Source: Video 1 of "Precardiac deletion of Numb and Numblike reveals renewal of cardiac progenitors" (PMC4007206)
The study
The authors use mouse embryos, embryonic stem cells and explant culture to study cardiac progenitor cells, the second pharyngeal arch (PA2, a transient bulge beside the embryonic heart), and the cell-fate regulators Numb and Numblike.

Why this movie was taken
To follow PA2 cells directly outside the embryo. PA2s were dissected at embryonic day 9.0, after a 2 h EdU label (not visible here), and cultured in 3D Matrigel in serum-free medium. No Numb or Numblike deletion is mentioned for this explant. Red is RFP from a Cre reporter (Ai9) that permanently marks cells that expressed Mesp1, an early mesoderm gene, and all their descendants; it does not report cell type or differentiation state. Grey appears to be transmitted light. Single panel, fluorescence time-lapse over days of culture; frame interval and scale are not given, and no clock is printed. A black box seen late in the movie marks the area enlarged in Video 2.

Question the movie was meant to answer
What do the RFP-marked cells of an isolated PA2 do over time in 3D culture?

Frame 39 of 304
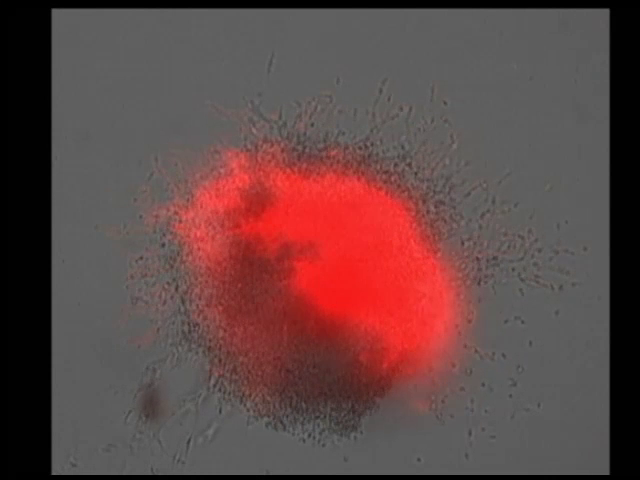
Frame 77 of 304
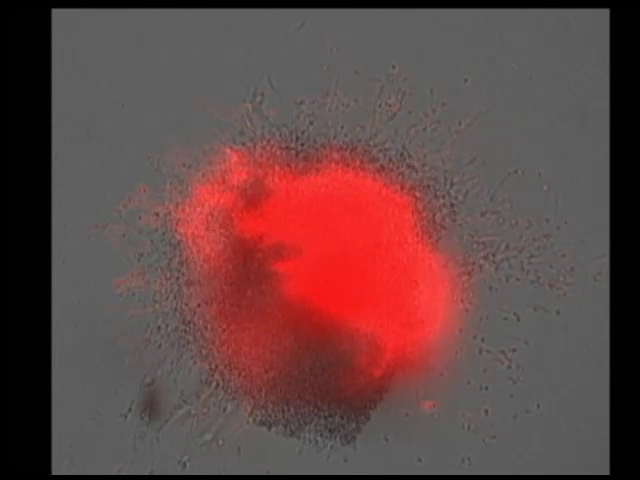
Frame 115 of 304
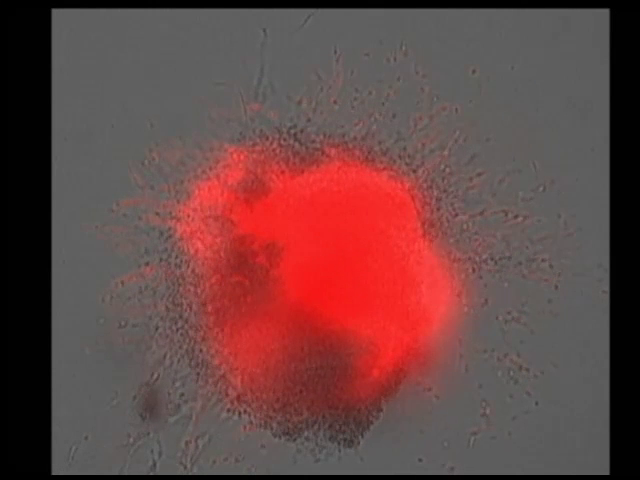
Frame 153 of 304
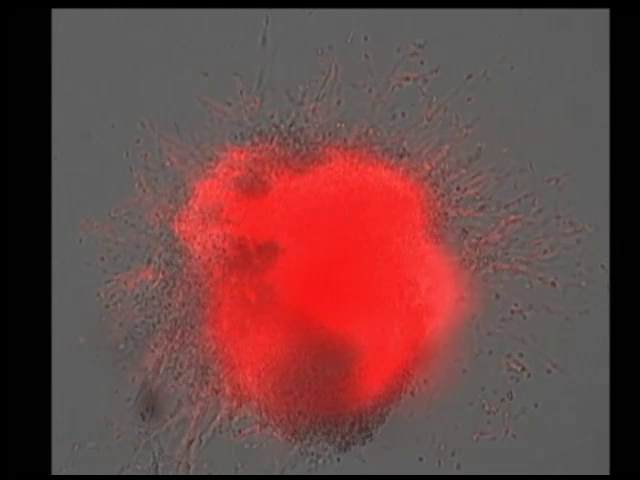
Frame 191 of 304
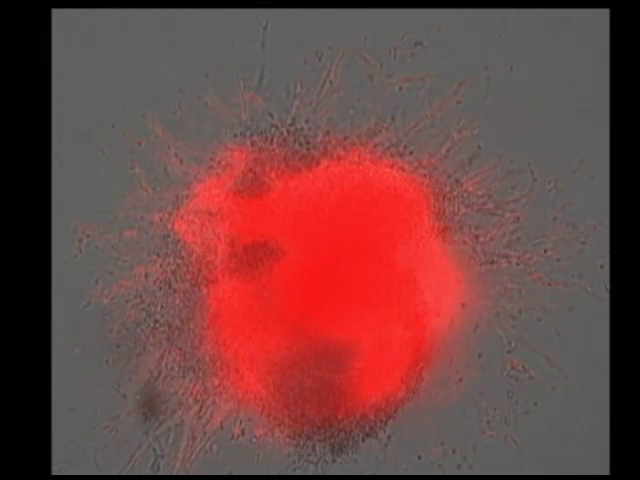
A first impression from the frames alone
RFP rises as a second focus, separate from the dense mesodermal mass. Frames show a diffuse RFP patch strengthening on the gap flank (clear by about frames 104-115), while a darker diagonal band still separates it from the dense mass. The band fades only around frames 130-156. Simple encroachment from the mass should fill the nearest tissue first, so this pattern argues against it as the only process. Inference: a second mesodermal population may be expanding, rising from deeper tissue or entering from the flank, or cells already there may be accumulating RFP. This revises the notes' emphasis on spread from the mass.

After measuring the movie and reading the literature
Labelled arch tissue brightens in place during culture
In one cultured mouse second pharyngeal arch, a weakly red region beside the bright mesodermal mass brightened about evenly across its width instead of being filled only by an advancing edge, but a ridge of signal joined it to the mass throughout, so it is not shown to be a separate population.

No test available here identifies which cells fill the weakly labelled half of this one explant. What can be asked is whether the pattern fits an edge spreading from the dense Mesp1-lineage mass.

The brightening is real: the flank patch goes from 65 to 182 by frame 134, while another unsaturated area goes only from 126 to 149. The separation is weaker than it looks. Seven of 12 routes from mass to patch cross a trough of at least 12 units at frames 104-156, but the middle routes dip no more than 9, and the patch peak never stands more than 8 units above a connecting ridge. Part of the dark band is transmitted-light shading. This is a shoulder, not an island, and it was already faintly labelled at frame 1.

The case against simple encroachment depends on the window. In frames 1-61, gain falls with distance from the mass, from 63 to 19, as an advancing edge would give. In frames 61-101 it is even, 32 to 36 from 15 to 80 px. So the later filling is not edge advance alone. Of 48 texture points, 30 passed quality checks; none moved net toward the left flank, and all 17 in the patch brightened when followed. Against this, 27 of the 30 gained less when followed than at a fixed position, so motion contributes a little. Glare at equal distance on the outer side stays at 65-84 while the flank side goes from 72 to 169.

The favoured inference is that cells already in the patch multiply, thicken the tissue or build up RFP, while the edge also advances. Thinner transmitted light and brighter outgrowth pixels mean these causes cannot be separated. Mass cells spreading at another depth remain a serious rival, because the tracked texture is in the focal plane and need not be the labelled cells. Entry from the flank is weak but not empty: on 3 of 8 lines the earliest rise is 20-30 px outside the patch centre, by 3-7 frames, yet on all 8 the outermost point is later than the centre.

The paper reports that the RFP cluster expands in the arch, and the figure of this explant shows fill beyond the day-4 outline. It does not mention a second focus or ask where the filling cells come from. Mixed states within this lineage are known in embryos.

The other two movies cannot test it. What is left as new is small: in one explant, part of the 'expansion' is an even rise across a region and not only an edge. Separated RFP stacks or photoconversion would decide.

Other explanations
1. Mass cells spreading above or below the patch, out of focus: about 25%. For: connecting ridge, front-like gain in frames 1-61. Against: even gain with distance after frame 61; 0 of 30 tracked points move toward the flank, but those are in-focus texture. Depth unresolved, so not excluded.
2. Second population entering from the flank or from deep tissue: about 10%. For: off-axis troughs; on 3 of 8 lines, those toward the lower left, half-rise is earliest 20-30 px outside the patch centre (86-90 against 93). Against: on 8 of 8 lines the outermost point is later than the centre (106-139 against 93), and 5 of 8 rise from the centre outward or nearly so; label is present from frame 1. My earlier statement that this had no positive support was too strong.
3. Edge advance alone: about 3%. Fits frames 1-61, not 61-101.
4. Exposure, display or glare alone: about 2%. Against: unsaturated upper-left control changes little; outer glare is flat.
Contributors inside the favoured view: thickening (transmitted light 56 to 47 by frame 134); RFP build-up per cell (brightest outgrowth pixels 61 to 99-107 by frames 115-156). Neither is separated from cell number.

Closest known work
Nearest: PMC4007206 (source, opened), same explant, reports expansion of Mesp1-lineage cells in PA2. Left as new: only that, in this explant, the later part of the filling is even across the patch and not just an advancing edge.
PMC8599455 (opened, passages): Mesp1-lineage cardiopharyngeal mesoderm holds several progenitor states. Same lineage; sequencing and in situ hybridization in embryos, no explant imaging in the passages read.
PMC9575135 (opened, passages): arch artery endothelium from second heart field lineage, so arch mesoderm is more than one cell type. Different arches, fixed tissue.
PMC2634972 (opened, passages): neural crest cells lie inside mesodermal cores of arches 1 and 2, making patchy label plausible. Fixed tissue.
Other hits read only as titles and openings; none described this.

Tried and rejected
Debris drift by phase correlation and template match gave erratic shifts or weak matches, so stage drift was not independently measured. One script failed on an empty bin and was rerun. Of 48 tracking points, 18 failed the match or return check; one earlier left-edge point failed by 22 px. A maximum-gain search picked the moving upper mass edge (x 391, y 180), not the patch. The line-based claim of greater gain far from the mass was narrowed to even gain after the ceiling-aware bins. Mass area by threshold (8,322 to 21,017 px) absorbs brightened tissue and is not a spread measure. Green-channel transmitted light is only a rough thickness measure.

